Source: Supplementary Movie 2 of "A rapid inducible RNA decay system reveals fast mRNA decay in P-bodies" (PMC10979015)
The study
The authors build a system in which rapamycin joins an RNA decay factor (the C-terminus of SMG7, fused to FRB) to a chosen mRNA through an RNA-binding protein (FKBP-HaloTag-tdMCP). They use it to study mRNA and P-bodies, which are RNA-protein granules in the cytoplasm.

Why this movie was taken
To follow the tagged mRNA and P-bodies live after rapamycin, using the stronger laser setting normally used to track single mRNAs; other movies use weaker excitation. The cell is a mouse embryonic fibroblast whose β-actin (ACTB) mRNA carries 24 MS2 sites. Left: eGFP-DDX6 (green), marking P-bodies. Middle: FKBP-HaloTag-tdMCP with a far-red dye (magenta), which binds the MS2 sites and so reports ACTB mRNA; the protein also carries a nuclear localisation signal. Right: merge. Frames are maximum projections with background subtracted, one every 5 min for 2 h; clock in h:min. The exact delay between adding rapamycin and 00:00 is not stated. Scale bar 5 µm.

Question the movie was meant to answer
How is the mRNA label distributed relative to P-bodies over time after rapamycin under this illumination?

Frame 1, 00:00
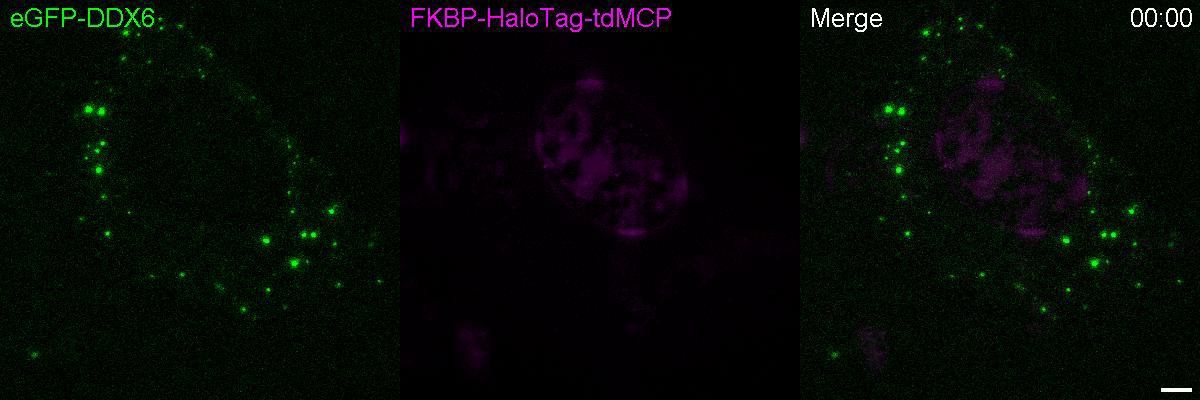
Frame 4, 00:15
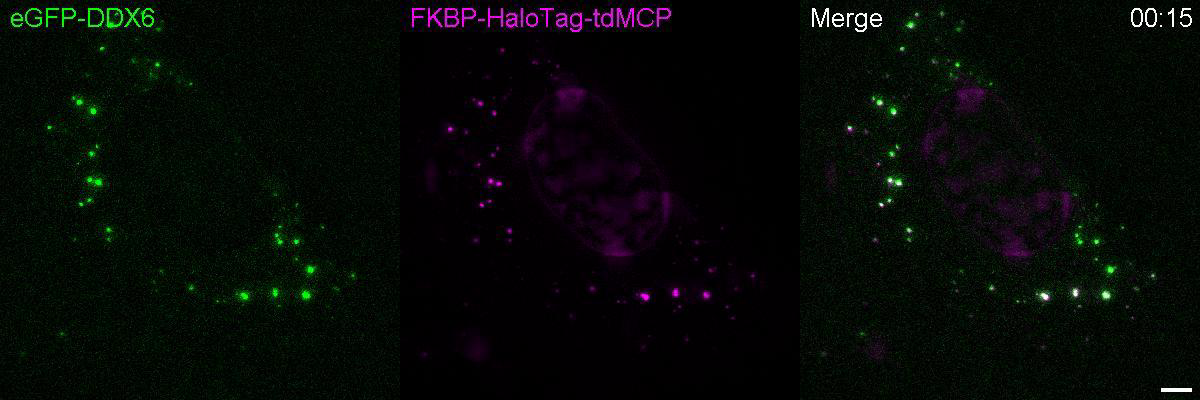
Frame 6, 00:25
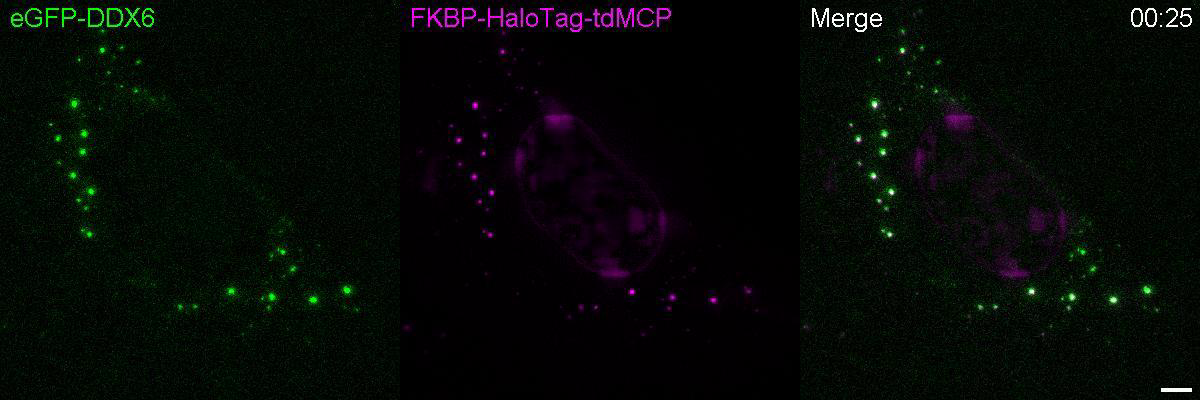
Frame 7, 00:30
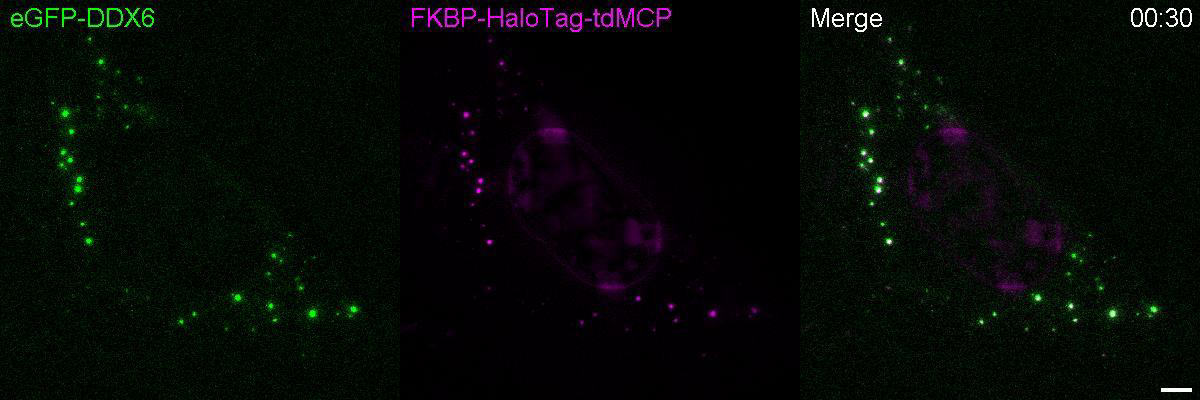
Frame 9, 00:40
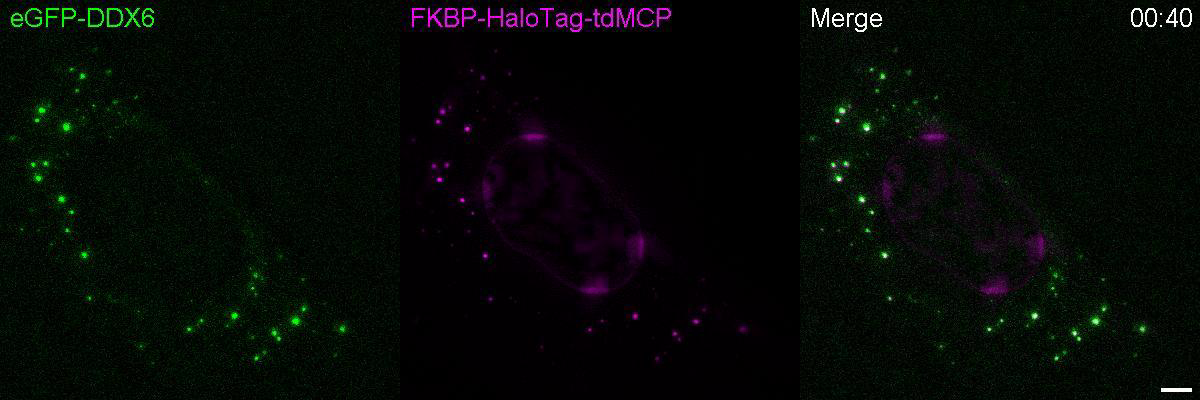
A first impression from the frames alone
Small, DDX6-poor granules appear to load first and large existing P-bodies later. Seen: at 00:05 the two largest upper-left P-bodies are nearly free of tdMCP, while small points beside and outside the column already carry it. At 00:10 more outlying points appear, some with little DDX6. By 00:15-00:20 there are fewer outlying points and the large bodies are bright. Inference: tethered mRNAs may first cluster or nucleate small granules that acquire DDX6 and join larger P-bodies, rather than entering large P-bodies one by one. Alternatives are a larger dilution volume in big bodies, faster encounter at the periphery, or focus. The notes record the DDX6-poor points, but not this as a size-dependent order of loading.

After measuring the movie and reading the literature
Large P-bodies do not clearly load label last
In this one cell, five minutes into the movie, none of the 18 clearly labelled mRNA spots lacked the P-body protein DDX6 and the largest P-body carried the most label, so small DDX6-free clusters forming first is not supported, although a mild delay in large P-bodies cannot be excluded.

The decisive test, following each labelled point to see when DDX6 arrives and whether it joins a larger body, cannot be run: bodies move and merge within the 5 min interval. What follows compares populations, in one cell per condition.

The first reader saw small, DDX6-poor points carrying mRNA label at 5 min while the two largest P-bodies stayed dark, and proposed that tethered mRNAs nucleate small granules that later gain DDX6 and fuse.

The pixels support part of this. Small peripheral points do carry label at 00:05 and several large bodies are dim. But one of the named pair is the largest DDX6 body and has the most label of any P-body in that frame; another large body ranks second. Label rises with DDX6 content in 5 of 5 frames (partial rho 0.58-0.82).

Against my reading, large bodies stand at 0.27 of their 15-20 min level at 00:05 and the rest at 0.43. The interval includes zero (-0.03 to 0.40); an injected additional two-fold lag is detected. Movie 3 leans the same way without significance, Movie 4 the other way. So a large-last order is significant in 0 of 3 movies, and a mild lag stays open.

In this cell granules do not visibly start without DDX6: 0 of 18 moderate label spots at 00:05 and 2 of 39 at 00:10 lack it. Fourteen of 56 spots at the low threshold look DDX6-poor at 00:10, but carry dim DDX6 on average (5.2+-1.1 against 0.5 at random sites), and five of 48 remain at 00:15. This cannot be generalised: in arsenite-treated Movie 4, up to 14 of 32 label spots lack a detected DDX6 spot at 00:20, falling to 2 of 21 at 00:30. Their mean DDX6 is also above background and the channel is noisy, but late DDX6 arrival there is not excluded.

Position describes the scatter in this cell: at equal DDX6 content, bodies farther from the nucleus carry more label at 00:05 (0.65), fading to 0.21 by 00:25. It is weak and non-fading in Movie 3 and absent in Movie 4. Its cause, supply or optics, is untested.

The paper states that granules form on pre-existing P-bodies within 5 min and not when P-bodies are removed; Fig. 5a shows this cell with label on DDX6 spots at 5 min, and its traces sum label in DDX6 regions. The nearest other paper opened, PMC9187665, reports Ago2-tethered mRNAs clustering and coalescing with P-bodies over hours.

Conclusion: the proposed order is not established at this resolution; ordinary loading of existing P-bodies is the best reading (about 0.65), and nothing new is established.

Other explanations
(1) Clusters form without DDX6, acquire it, then join large bodies. For: 14 faint points at 00:10 fall to 5 at 00:15; in Movie 4 DDX6-undetected spots fall from 14/32 to 2/21 between 00:20 and 00:30, which could be DDX6 arrival. Against: 0/18 at 00:05 here; 'poor' spots carry mean DDX6 above background in both movies; the paper reports no granules after DDX6 knockdown or cycloheximide. A step under 5 min is untested. About 0.1.
(2) Mild lag in large bodies, e.g. larger volume to fill. For: 0.27 vs 0.43 here, 0.41 vs 0.50 in Movie 3, and the medians of a check. Against: every CI includes zero; label/DDX6 is independent of DDX6 at 00:05 (rho about 0); reversed in Movie 4. About 0.25.
(3) Focus, depth or inclined laser excitation suppressing label near the nucleus (contributor to the position effect, not exclusive). For: HTIRF unit in Methods. Against: DDX6 is bright in the same bodies; projections were used. About 0.35.
(4) Noise or compression producing the points. Against: 0 cytoplasmic label spots above 15 at 00:00, 18 at 00:05. About 0.05.

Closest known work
PMC10979015 (source, opened): same movie; granules form on pre-existing P-bodies; no size or position analysis in the parts read.
PMC9187665 (nearest other paper, opened by passages): tethered Ago2 makes MS2-labelled reporter mRNAs cluster and coalesce with P-bodies over 4-16 h. Same: tethering, HaloTag-MCP label, cluster-then-coalesce idea. Differs: hours, Ago2, no order by P-body size in the passages read.
PMC10526803 (opened by passages): single mRNAs often sit at P-body and stress-granule boundaries; no induced loading or size order.
PMC10978804 (abstract only): DDX6 and granule assembly.
Pitchiaya 2019 seen only as a citation, not found by search; a lead.
Left as new: nothing established; only the single-cell outward bias.

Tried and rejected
Automatic nuclear masks failed in part in the main movie, first by catching label text; in checks they let nuclear features in and made up to about half the label spots look DDX6-poor. A hand-fitted ellipse, drawn for the main movie only, replaced them. A right-flank versus rest test used the bad mask and crashed. Tracking single bodies was not attempted. No test needing finer time sampling, pre-rapamycin frames or P-body-free cells can be run on these files.

